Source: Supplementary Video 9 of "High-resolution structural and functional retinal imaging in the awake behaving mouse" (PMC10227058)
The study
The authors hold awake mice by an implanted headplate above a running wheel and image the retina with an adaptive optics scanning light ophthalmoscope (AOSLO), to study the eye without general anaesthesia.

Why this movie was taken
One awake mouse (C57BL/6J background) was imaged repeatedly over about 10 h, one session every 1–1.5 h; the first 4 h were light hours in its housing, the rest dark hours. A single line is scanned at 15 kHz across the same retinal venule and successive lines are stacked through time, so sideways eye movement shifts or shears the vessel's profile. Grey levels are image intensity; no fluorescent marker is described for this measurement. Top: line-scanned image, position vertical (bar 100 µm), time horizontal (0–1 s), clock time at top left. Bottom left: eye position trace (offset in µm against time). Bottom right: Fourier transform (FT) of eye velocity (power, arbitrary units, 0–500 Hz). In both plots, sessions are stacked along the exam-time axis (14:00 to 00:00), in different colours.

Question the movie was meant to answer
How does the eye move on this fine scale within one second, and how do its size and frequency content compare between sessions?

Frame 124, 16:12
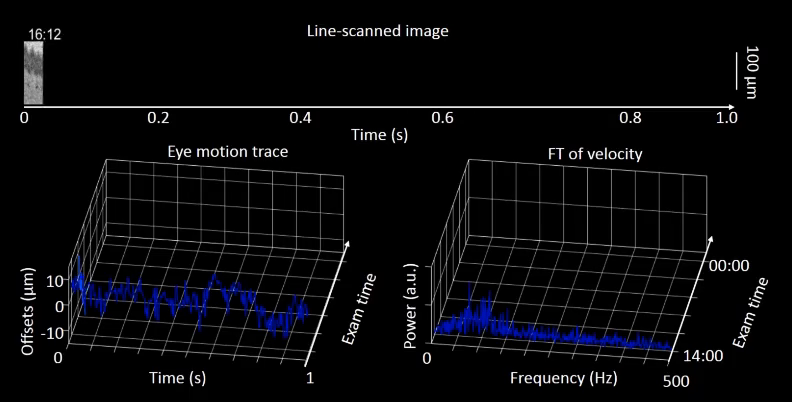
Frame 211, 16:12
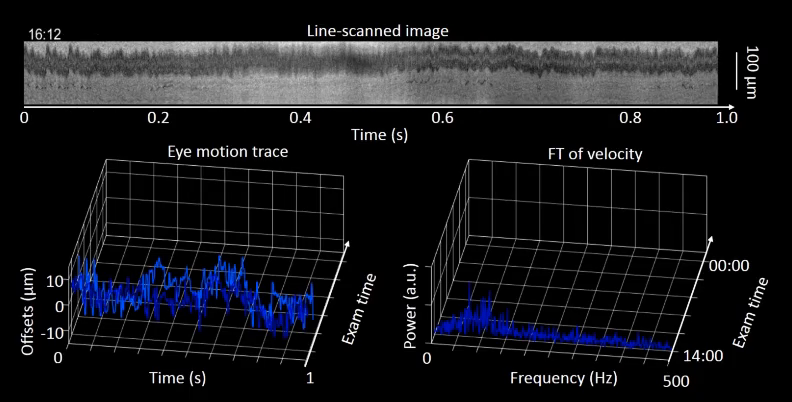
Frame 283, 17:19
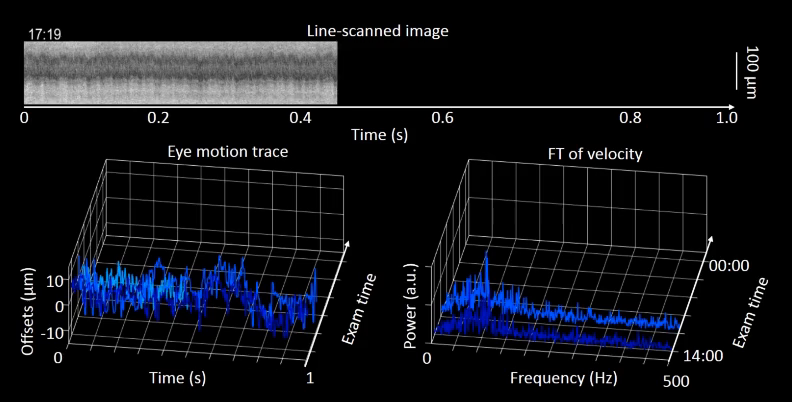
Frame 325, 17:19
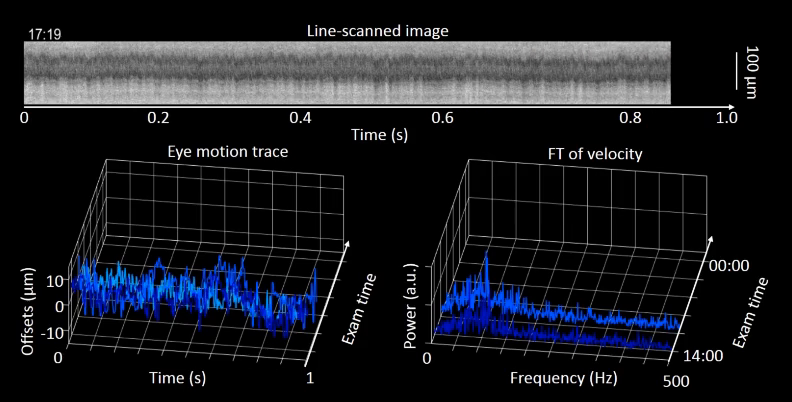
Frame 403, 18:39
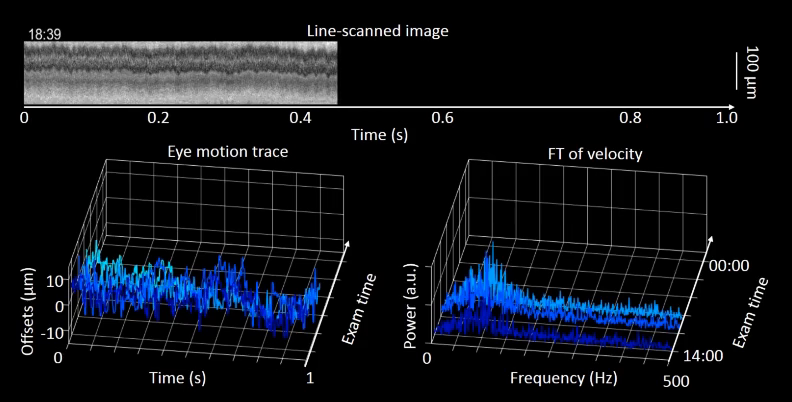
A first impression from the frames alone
The awake mouse eye has a stable 60–130 Hz tremor band for more than ten hours. Seen: every completed velocity spectrum concentrates power at about 60–130 Hz, often with a narrow peak near 100 Hz, whether slow gaze movement is small (17:19, 23:13) or large (19:43). Known: human ocular tremor has a similar frequency but far smaller angular size. Inference: a persistent source, either extraocular motor-unit firing or a globe, headplate or rig resonance excited by a living animal, is largely decoupled from the slow movement. Velocity weighting favours high frequencies, so the low edge of the band is partly a choice of measure.

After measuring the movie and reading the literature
Awake mouse eye shakes rapidly, all day long
In all nine one-second samples taken over ten hours from one awake mouse, the retina trembled by a few micrometres at up to about 150 times a second; the effect is real, but it is one of the main results the authors already plot and describe, and its cause is untested.

What makes the eye tremble was not tested: no muscle recording, head accelerometer or model-eye scan exists in this material. What can be checked is whether the tremble is real, and it is.

A vein scanned along one line 15,000 times a second jitters by a few micrometres, and the reader noticed that the velocity of this jitter piles up around 60-130 Hz. All nine of nine plotted spectra have the hump. I tracked the vein again in the line-scanned picture, and the hump came back in nine of nine sessions, with centroids of 98-110 Hz and about 2 µm rms between 60 and 130 Hz.

It belongs to the awake state. In the anaesthesia movie, motion in this band was below the single awake baseline (0.64 px) in 30 of 30 deep ketamine/xylazine records, at most 0.22 px. Motion added to two deep-anaesthesia pictures was recovered (r = 0.98 and 0.99). Another awake recording, displayed at a different rate, had the same upper edge.

Some results went against the reader, or against me. The narrow peak near 100 Hz is no more than one second of random motion gives (p = 0.19). In position rather than velocity, the pooled spectrum has no 100 Hz peak: it slopes gently, then drops about 17-fold between 60-130 and 160-200 Hz. Sessions differ slightly more than one unchanging process predicts (p = 0.02), so 'stable' is fair and the paper's 'identical' is strong. The upper and lower parts of the vessel agree only weakly in four of nine sessions.

Independence from slow movement is supported. Within sessions the tremor does not follow slow speed. Under light anaesthesia, eight of 18 records had slow motion at or above awake level; in six, tremor was still 0.21-0.34 px. The other two gave higher values, but the overlaid trace shows the tracker losing the vessel. This is one mouse and one awake second.

Eye muscle or head and clamp remains open, since anaesthesia quiets both. By analogy with human microtremor, absent in a denervated eye and slower under anaesthesia, I favour motor-unit drive (about 0.6); that is inference.

None of the main finding is new. The paper names the band near 100 Hz, plots all nine spectra in Fig. 7d,e, gives the amplitude, discusses human tremor and shows loss under anaesthesia with reduced bandwidth on recovery.

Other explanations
1. Head, headplate or clamp vibration driven by a live, toned animal. For: one-sided 3D-printed clamp and free running wheel; deep KX would silence it too. Against: no narrow line beyond chance; same edge in Video 8 (same laboratory rig type, so weak). Not tested. Probability 0.3.
2. Tracker noise plus velocity weighting. For: no 100 Hz peak in pooled position; weak split-half coherence in 4 of 9 sessions, 13:54, 17:19, 20:59 and 23:13. Against: 30 of 30 deep-KX records low, injection test, coherence 0.41-0.78 in the other 5 sessions against 0.02-0.17 at 150-200 Hz. Probability 0.04.
3. A scanner, motor or mains line fixed to the rig. Against: no such hump in deep-KX records; peaks vary between sessions as random speckle does. Probability 0.02.
4. Display blur or strip averaging making the upper edge. Against: 32-line strips at 15 kHz sample at 468 Hz; Video 8 has the same edge at another display rate. Probability 0.04, for the edge only.

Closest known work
PMC10227058 (opened): the source paper; same animal, same data, same claim. Left as new: only that narrow peaks are at chance level, and an explicit count for the slow/fast dissociation under light anaesthesia.
PMC10471653 (opened in passages): review of human ocular microtremor. Same: 70-130 Hz, lower frequency under anaesthesia, none detected in a denervated eye, taken as neurogenic. Differs: human only.
PMC6750810 (opened in passages): human AOSLO. Slight bump at 50-100 Hz, just over 5 arcsec SD in that band. Differs: human; the source paper's 10.5 arcmin is far larger in angle, though not the same measure.
PMC3629042 (abstract only, not opened): human microtremor with a piezo sensor, 70-103 Hz.
Searches 22, 23, 24, 30, 31, 35 and 37 returned no other report of such tremor in mice.

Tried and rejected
Narrow 100 Hz oscillator: line heights match random surrogates. Bursting: kurtosis 2.7-3.1 in 6 of 9 sessions, 3.3 in 23:13, 3.8 and 4.3 in 19:43 and 16:12, so no general bursts. Coupling to slow speed within sessions: none in 9 of 9. Tracker artefact: deep-KX and injection tests. The two wild light-KX records were excluded before I had inspected them; I then inspected them and found tracking failure. Wider search range (14 px): breaks the tracker in 3 of the 5 records tried and was not used. Day/night trend: not tested; nine one-second samples from one mouse cannot support one. My first digitising script failed on empty columns and was replaced (then 10).

